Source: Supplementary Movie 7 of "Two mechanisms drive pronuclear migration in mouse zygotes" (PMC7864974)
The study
The authors film live mouse zygotes made by in vitro fertilization of eggs injected with mRNAs for fluorescent markers. They follow the male and female pronuclei, which enclose the paternal and maternal chromosomes, and test what the actin and microtubule cytoskeletons do in their movement.

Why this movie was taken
It looks at F-actin close to the forming male pronucleus, near the cell surface. The zygote expresses EGFP-UtrCH, an F-actin marker; no drug treatment is stated. There is one panel, a single Airyscan optical section at the central plane of the pronucleus. Colours are a pseudocolour map of F-actin intensity, not different markers: in the frames, dark blue appears lowest, then brighter blue, green and red, with grey apparently highest. DNA and nuclear envelope are not marked. The clock starts at the beginning of acquisition, not at pronuclear formation, and runs to 01:58:43 over 420 frames, averaging about 17 s per frame. Scale bar 10 µm.

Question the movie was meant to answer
How is F-actin distributed at the cell surface and around the male pronucleus, and does this, or the pronucleus's position, change over time?

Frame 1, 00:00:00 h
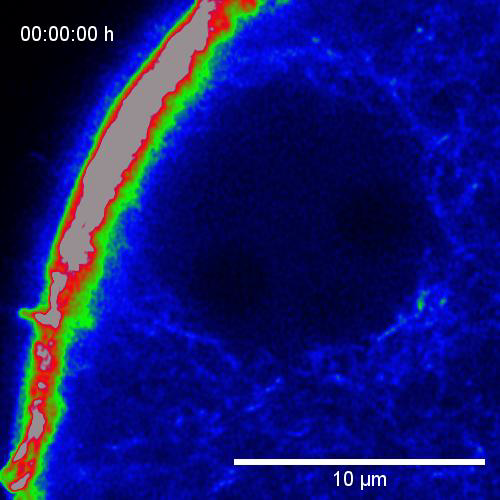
After fertilization, the sperm chromatin decondenses and is enclosed in a new nuclear envelope, forming the male pronucleus just beneath the egg surface. It must then travel inward to meet the female pronucleus. In mouse eggs, sperm chromatin induces an actin-rich cortical cap that bulges into a fertilization cone and regresses around the time pronuclei form [PMC2746308]; cortical actin, a cytoplasmic actin mesh, and microtubules with dynein are all candidates for moving the pronucleus. EGFP-UtrCH binds F-actin, so this movie asks whether the actin above and around the pronucleus reorganizes, and whether the pronucleus leaves the surface.

At the start, the pronucleus is already large and rounded, about 11 µm across, and sits within 2 µm of the dense cortex. It shows as an F-actin-poor region, with two still darker areas that are probably nucleolus precursor bodies. The cortex is polarized: its densest F-actin forms a thick, continuous band over the pronucleus, thinning and breaking into patches farther along the surface, where a small microvillus-like protrusion projects. This band is probably the fertilization cone's actin cap. It is only gently curved, and the pronucleus is large, so most of the cone has probably flattened already. On the cytoplasmic side, a much sparser mesh surrounds the pronucleus, with short bundles and bright foci along its edge, but no continuous dense shell. Whether any of this pushes or merely surrounds the pronucleus cannot be told yet.

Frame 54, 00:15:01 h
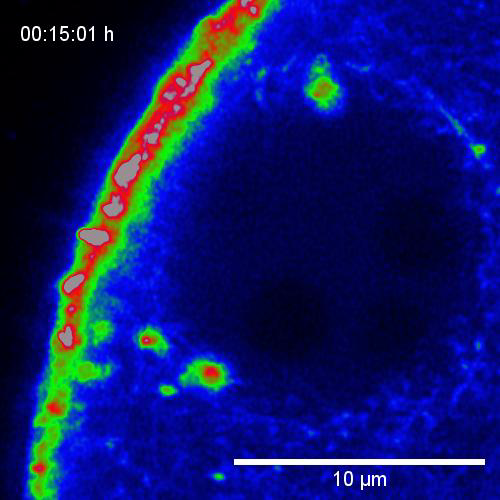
The fertilization cone's actin cap is losing F-actin, while dense actin bodies leave the cortex at its margins. The cap stays largely continuous for about 7 minutes, then breaks into patches by 10 to 15 minutes, and the area at the top of the intensity scale falls to about a quarter. Bleaching alone is unlikely, because new bodies reach the top of that scale while the cytoplasmic mesh does not dim, though a shift in focal plane could contribute.

The first body forms where the protrusion stood: the cortex thickens and bulges inward by 3 to 5 minutes, a two-lobed body separates at about 6, and its main lobe rounds into a hollow, dense-rimmed body about 1.5 µm wide by 9. It stays recognizable until about 12 minutes, brightening and dimming as it moves deeper. At the cap's opposite margin, a cortical spur at 9 minutes is followed by a dense body near the pronucleus that peaks at 13 and fades. This looks like actin-coated membrane pinching inward, as in macropinocytosis, with the coat assembling and disassembling around it, but membrane is unmarked.

The pronucleus enlarges slightly, to nearly 12 µm, and remains close to the surface. Most of its inward shift is shared with the cortex, so cell drift or cone flattening could explain it; detachment is not evident. The surrounding mesh keeps remodelling without forming a dense shell.

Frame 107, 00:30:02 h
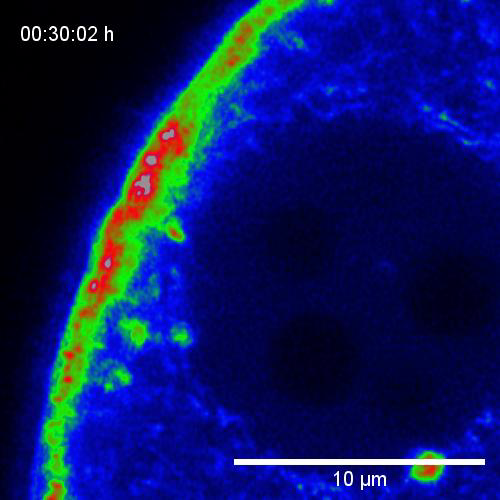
The male pronucleus is growing rather than leaving the surface. It expands from about 12 to nearly 14 µm, fastest between about 15 and 20 minutes, so its far side reaches deeper into the cytoplasm while its near side stays within 1–2 µm of the cortex. Cortex and pronucleus again shift inward together, which suggests cell drift or cone flattening. At least four probable nucleolus precursor bodies become distinct by 17 minutes, fitting pronuclear maturation, though a change of optical plane could also expose them.

The actin cap keeps thinning gradually: the densest patches shrink but remain over the pronucleus, so polarity persists. From 20 minutes, its inner face frays into a looser mesh with short inward projections, probably local assembly or disassembly of the cap.

Not all actin bodies are fleeting. One about 1 µm wide, at times ring-like, travels roughly 5 µm along the pronuclear margin toward the cell interior between 16 and 24 minutes, about 0.6 µm per minute. It repeatedly dims and brightens on the way, then elongates and is lost. Cell drift is far too small to account for this, so it is probably cargo, perhaps a vesicle, carried by transport or flow while its actin coat turns over. Another dense body lies at the deep pronuclear edge at 30 minutes. Neither looks like a sustained push on the pronucleus, and the perinuclear mesh remains sparse.

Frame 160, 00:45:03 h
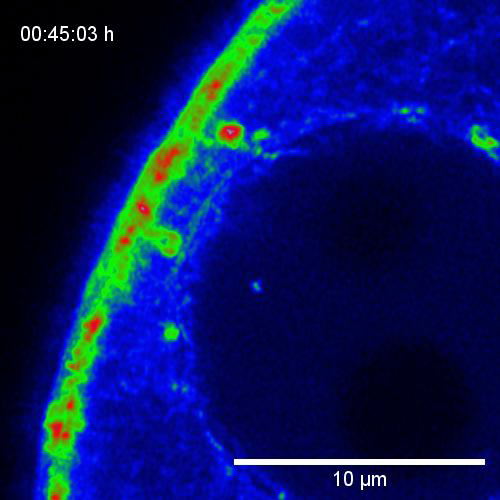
The fertilization cone's actin cap is dispersing, and a sparse zone opens between cortex and male pronucleus. The loose mesh from the cap's inner face still fills much of this space at 32–37 minutes, then thins. By 45 minutes fine filaments run parallel to the pronuclear surface and the cortical band is thinner, with its densest patches no longer concentrated over the pronucleus, so polarity has weakened. The clear gap is now 2 to 2.5 µm, but the distance to the outer cell surface has hardly changed, so cap thinning accounts for most of it. In this plane the pronucleus stays about 14 µm wide, so its growth has slowed.

Actin bodies keep turning over. At 38 minutes a dense strand nearly 7 µm long assembles along the pronuclear edge within about 20 seconds and breaks into fragments over the next half minute, showing how fast F-actin can build there. Another body at 45 minutes is a hollow loop joined to the cortex by a neck, strengthening the case for actin-coated membrane internalization.

Inside the pronucleus, probable nucleolus precursor bodies fuse twice. At about 32 minutes one flattens and is replaced by a larger round body as a fainter neighbour vanishes; at 38.5 minutes two adjacent bodies become one larger body, shifted toward the vanished one, within 17 seconds. Liquid-like fusion of several such bodies into one is known in mouse zygotes [PMC6101414]. Small foci within the pronucleus may be nuclear F-actin or envelope folds.

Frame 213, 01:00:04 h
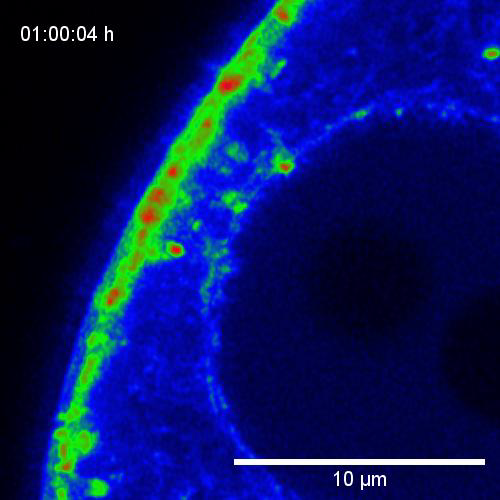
The male pronucleus has barely begun to leave the surface but is apparently turning in place. The space between cortical band and pronuclear edge fluctuates around 2 µm and reaches nearly 3 µm by 60 minutes. The distance to the outer cell surface rises by only a few tenths of a micrometre, so true retreat is slight, and uneven thinning of the cortical band or focal drift could contribute. The far side lies out of view, so growth cannot be separated from displacement of the pronuclear centre.

Two probable nucleolus precursor bodies swing around each other by roughly 40–50°, mostly between 48 and 56 minutes: the upper one moves toward the cortex and then back, while the lower one moves away. This suggests pronuclear rotation, perhaps driven by unmarked microtubules and dynein, unless the bodies move within the nucleus.

The gap did not stay cleared: loose mesh and dense actin bodies repeatedly refill it, some reaching the pronuclear edge. At 47 minutes the cortex beside the pronucleus folds inward into a cluster of hollow actin loops, probably another internalization site, gone within a minute or so. Brief dense patches flicker along the cortex, without lasting polarity. A thin, broken actin line traces the pronucleus, not a thick pushing shell.

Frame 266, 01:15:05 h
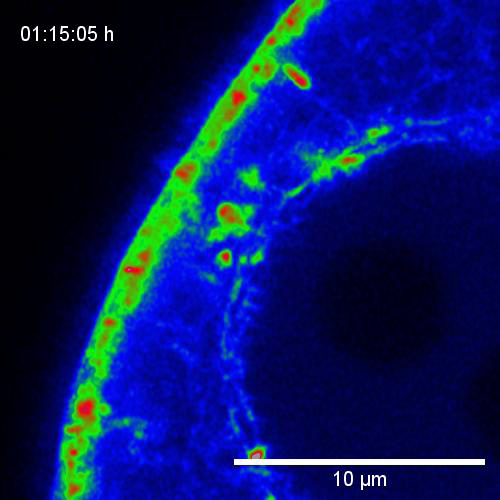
The male pronucleus now starts to separate from the surface, while F-actin builds up along its cortex-facing side. The space outside it stays a little under 3 µm until about 65 minutes, then widens to nearly 4 µm by 75. The distance to the outer cell surface grows by a similar amount while the cortex itself shifts inward only about half a micrometre, so most of this retreat is not shared drift. Tilt or focal change remains possible. The two visible probable nucleolus precursor bodies largely keep their alignment, so the earlier apparent rotation has slowed or paused.

The thin perinuclear line becomes several roughly parallel filaments or bundles, brightest on the upper flank by 75 minutes. They could brace or shear the pronucleus, but remain patchy, and the angular nuclear edge beside them might reflect local force or envelope folding.

Actin bodies increasingly appear at this edge. A body that forms on the cortex at 60 minutes stays almost in place just beneath it for about 4 minutes, elongating, dimming and rebrightening. A bright body at the pronuclear edge at 65 minutes is a different one, since both are visible together, so delivery from cortex to pronucleus is not shown here. The cortex stays continuous, with shifting dense patches but no restored cap.

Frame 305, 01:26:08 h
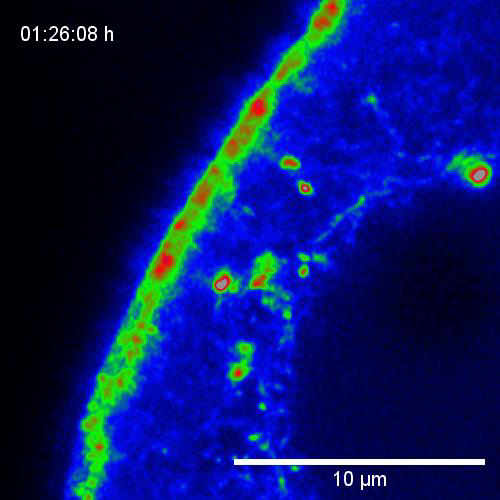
The male pronucleus keeps pulling away from the surface: the gap to the cortex's inner edge grows from nearly 4 to about 5.5 µm in 11 minutes. The cortex shifts inward by a little under 1 µm, and this comes on top of that. The large probable nucleolus precursor body becomes indistinct, so a change in optical plane or nuclear turning could contribute.

The bundles on the upper flank thin into a broken line, and those lower down fragment into foci, so the F-actin build-up was transient and separation does not depend on a lasting actin shell here. A compact actin body on that flank is seen without a break for 9 minutes, dimming and rebrightening every minute or two while moving nearly 6 µm along the pronuclear edge toward the cell interior. This suggests longer-lived, repeatedly recoated cargo, perhaps a vesicle, carried by transport, flow or nuclear rotation.

New bodies project from the cortex and appear free beneath it. At 79 minutes a strand, and at 84 a chain of bodies, briefly span the gap, possibly as transient links, though force is untested.

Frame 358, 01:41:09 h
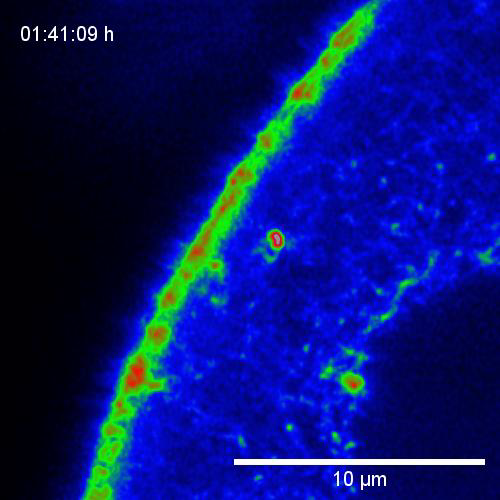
The male pronucleus now clearly leaves the surface: the gap between its edge and the cortex's inner face widens from about 5.5 to 7.5 µm in 15 minutes. The cortex shifts inward by only about 1 µm, so shared drift does not explain this, and the cap has long been thin. Separation proceeds fairly steadily, at about 0.15 µm per minute, much as in the preceding minutes. Tilt, focal change or pronuclear shrinkage could still contribute, because the far side is out of view. The cortex above is visibly flatter than at the start.

No dense actin column or shell fills the space behind the pronucleus. Sparse mesh occupies it instead, while perinuclear foci cluster at 91 minutes, a line along the upper flank breaks up by 98, and a similar one is present at 101. Elongated actin bodies about 3 µm long lie in the gap at 98 but are gone by 101. Such brief structures make sustained pushing by actin unlikely, though not excluded. Microtubule and dynein pulling, known to move pronuclei in other work, is probably the better candidate, but is unmarked here. Bodies still form beneath the cortex, whose dense patches are brief and restore no cap.

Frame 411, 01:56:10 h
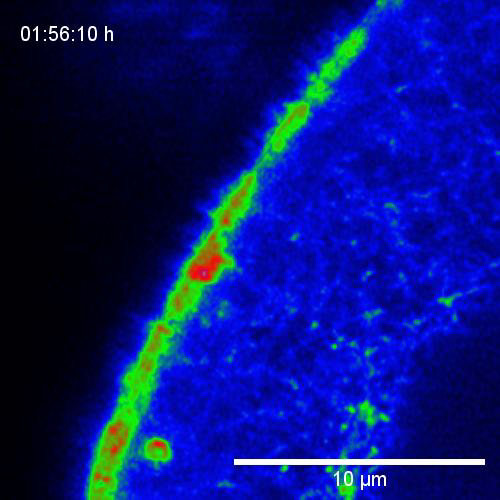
The male pronucleus keeps moving away from the surface for a few minutes and then nearly stops. The gap behind it grows from about 7.5 to just over 9 µm, almost all of it by about 110 minutes. The cortex shifts by less than half a micrometre, so drift does not account for this, though the hidden far side still leaves tilt or focal change open.

Actin bodies flare twice near the trailing edge. Several gather by 103 minutes and reach the densest F-actin level at 106, some touching, then little remains by 108. Others peak at 113, and a dense rod about 2 µm long appears at 115.6 minutes and is gone 17 seconds later. Such brief bursts suggest rapid assembly and disassembly, probably on membrane cargo. Only the first burst coincides with retreat; during the second the pronucleus barely moves, which argues against steady comet-like propulsion. The line along the upper flank also vanishes, re-forms by 111 and fades again.

At 115 minutes the cortex buds off a dense body about 2 µm long, which within a minute shrinks to a small hollow body just beneath it, so probable internalization continues. One dense cortical patch appears, but the cap stays dispersed.

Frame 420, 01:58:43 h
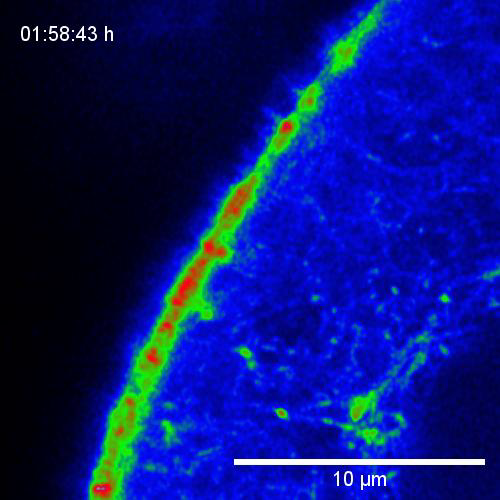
The male pronucleus ends the movie well clear of the surface, with no resolvable further retreat in these 2.5 minutes: the gap stays at about 9.5 µm. F-actin around it meanwhile turns over within tens of seconds. A very dense pair of bodies with trailing strands, deep in the cytoplasm, is gone 17 s later, and a 2 µm body beneath the cortex loses most of its signal equally fast. Such losses suggest rapid disassembly of actin coats, though bodies could also leave this thin optical section. Other bodies earlier kept their identity for 8 to 9 minutes while dimming and rebrightening, so losing the coat need not mean losing the structure beneath it.

Bright bodies reach the trailing edge at 118 minutes and give way to a tangled cluster, from which bundles now run along the upper flank, another likely transient assembly. The cortex still forms short inward spurs, probably internalization sites, but no restored cap. Overall, separation followed cap dispersal without a lasting actin structure behind the pronucleus; causation remains untested.

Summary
Fertilization places the male pronucleus beneath an actin-rich cortical cap, from which it must travel inward to meet the female pronucleus. At the start, dense F-actin covered the nearby pronucleus, while only a sparse mesh lined its cytoplasmic side. The cap became patchy by 10–15 minutes and thinned until its polarity had weakened by 45 minutes. Meanwhile the pronucleus grew from about 11 to 14 µm but stayed near the surface.

Separation was slight at 60 minutes, became clear after about 65 and then continued fairly steadily: the gap grew from under 3 µm to nearly 4 at 75 minutes, about 5.5 at 86 and 7.5 at 101, and levelled off above 9 µm from about 110. Throughout, dense actin bodies formed at and beneath the cortex, flared and dimmed, reaching the pronuclear edge more often later, where actin bundles also assembled transiently. Spire proteins and Formin-2 are known to nucleate actin in mouse oocytes [PMC3128265], and they can do so on Rab11a vesicles. A companion recording shows Rab11a gathering at the cortex over a young male pronucleus; similar vesicles, endocytosis or both could explain the bodies here. Microtubules and dynein, unmarked here, are candidate movers.

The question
The movie answers the distribution clearly: F-actin is densest at the cortex, initially over the pronucleus (00:00), and sparse around it. Cortical polarity fades (00:30, 01:15), while perinuclear actin becomes more prominent but stays patchy and transient (01:15, 01:41, 01:58). Inward movement is answered only partly. The widening gap shows local separation, but the hidden far side and single plane leave tilt, focus and pronuclear size unresolved.

The cause is not answered. Cortex and pronucleus shifted together early on, which fits drift or cone flattening. The visible cortex does flatten gradually: its fitted radius rises from about 28 to about 40 µm, close to that of a whole zygote, so a shallow remaining bulge probably relaxed. That relaxation is small, well under 1 µm across the visible arc, and cannot supply most of the later separation. In companion zygotes the cone stands out around a smaller pronucleus and flattens early, so the fast cone-driven step had probably mostly passed before filming. No lasting actin shell appears, but brief local nucleation could still push, so doubts about actin pushing should stay tentative.

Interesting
First, some actin bodies look hollow. One pinched off the cortex at about 6 minutes and rounded into a ring, and one at 45 minutes joined the cortex by a neck. Two others were followed for 8–9 minutes while moving 5–6 µm along the pronuclear edge, repeatedly dimming and rebrightening. They could be internalized membrane or vesicles nucleating actin. Rapid turnover of the actin on longer-lived structures is well supported; membrane identity is a guess. Fluorescent dextran uptake, membrane and Rab11a markers, and acute formin or Arp2/3 inhibition would separate these possibilities.

Second, actin beside the pronucleus can assemble very fast: a strand nearly 7 µm long appeared and fragmented within about a minute at 38 minutes, and parallel bundles built up near 75 minutes, fragmented by 86, and reappeared later. They might brace, shear or push the nucleus. Their presence is clear, their function unknown. Fast volumetric imaging with an envelope marker, plus laser cutting of bundles, could reveal recoil or deformation.

Third, probable nucleolus precursor bodies fused at 32 and 38.5 minutes, the second pair within 17 seconds, as liquid droplets would and as known in mouse zygotes [PMC6101414]; two bodies then swung by about 40–50° between 45 and 60. Fusion is well supported; pronuclear rotation is less certain in one plane. Three-dimensional nucleolar and envelope tracking, with dynein or microtubule inhibition, would test it.

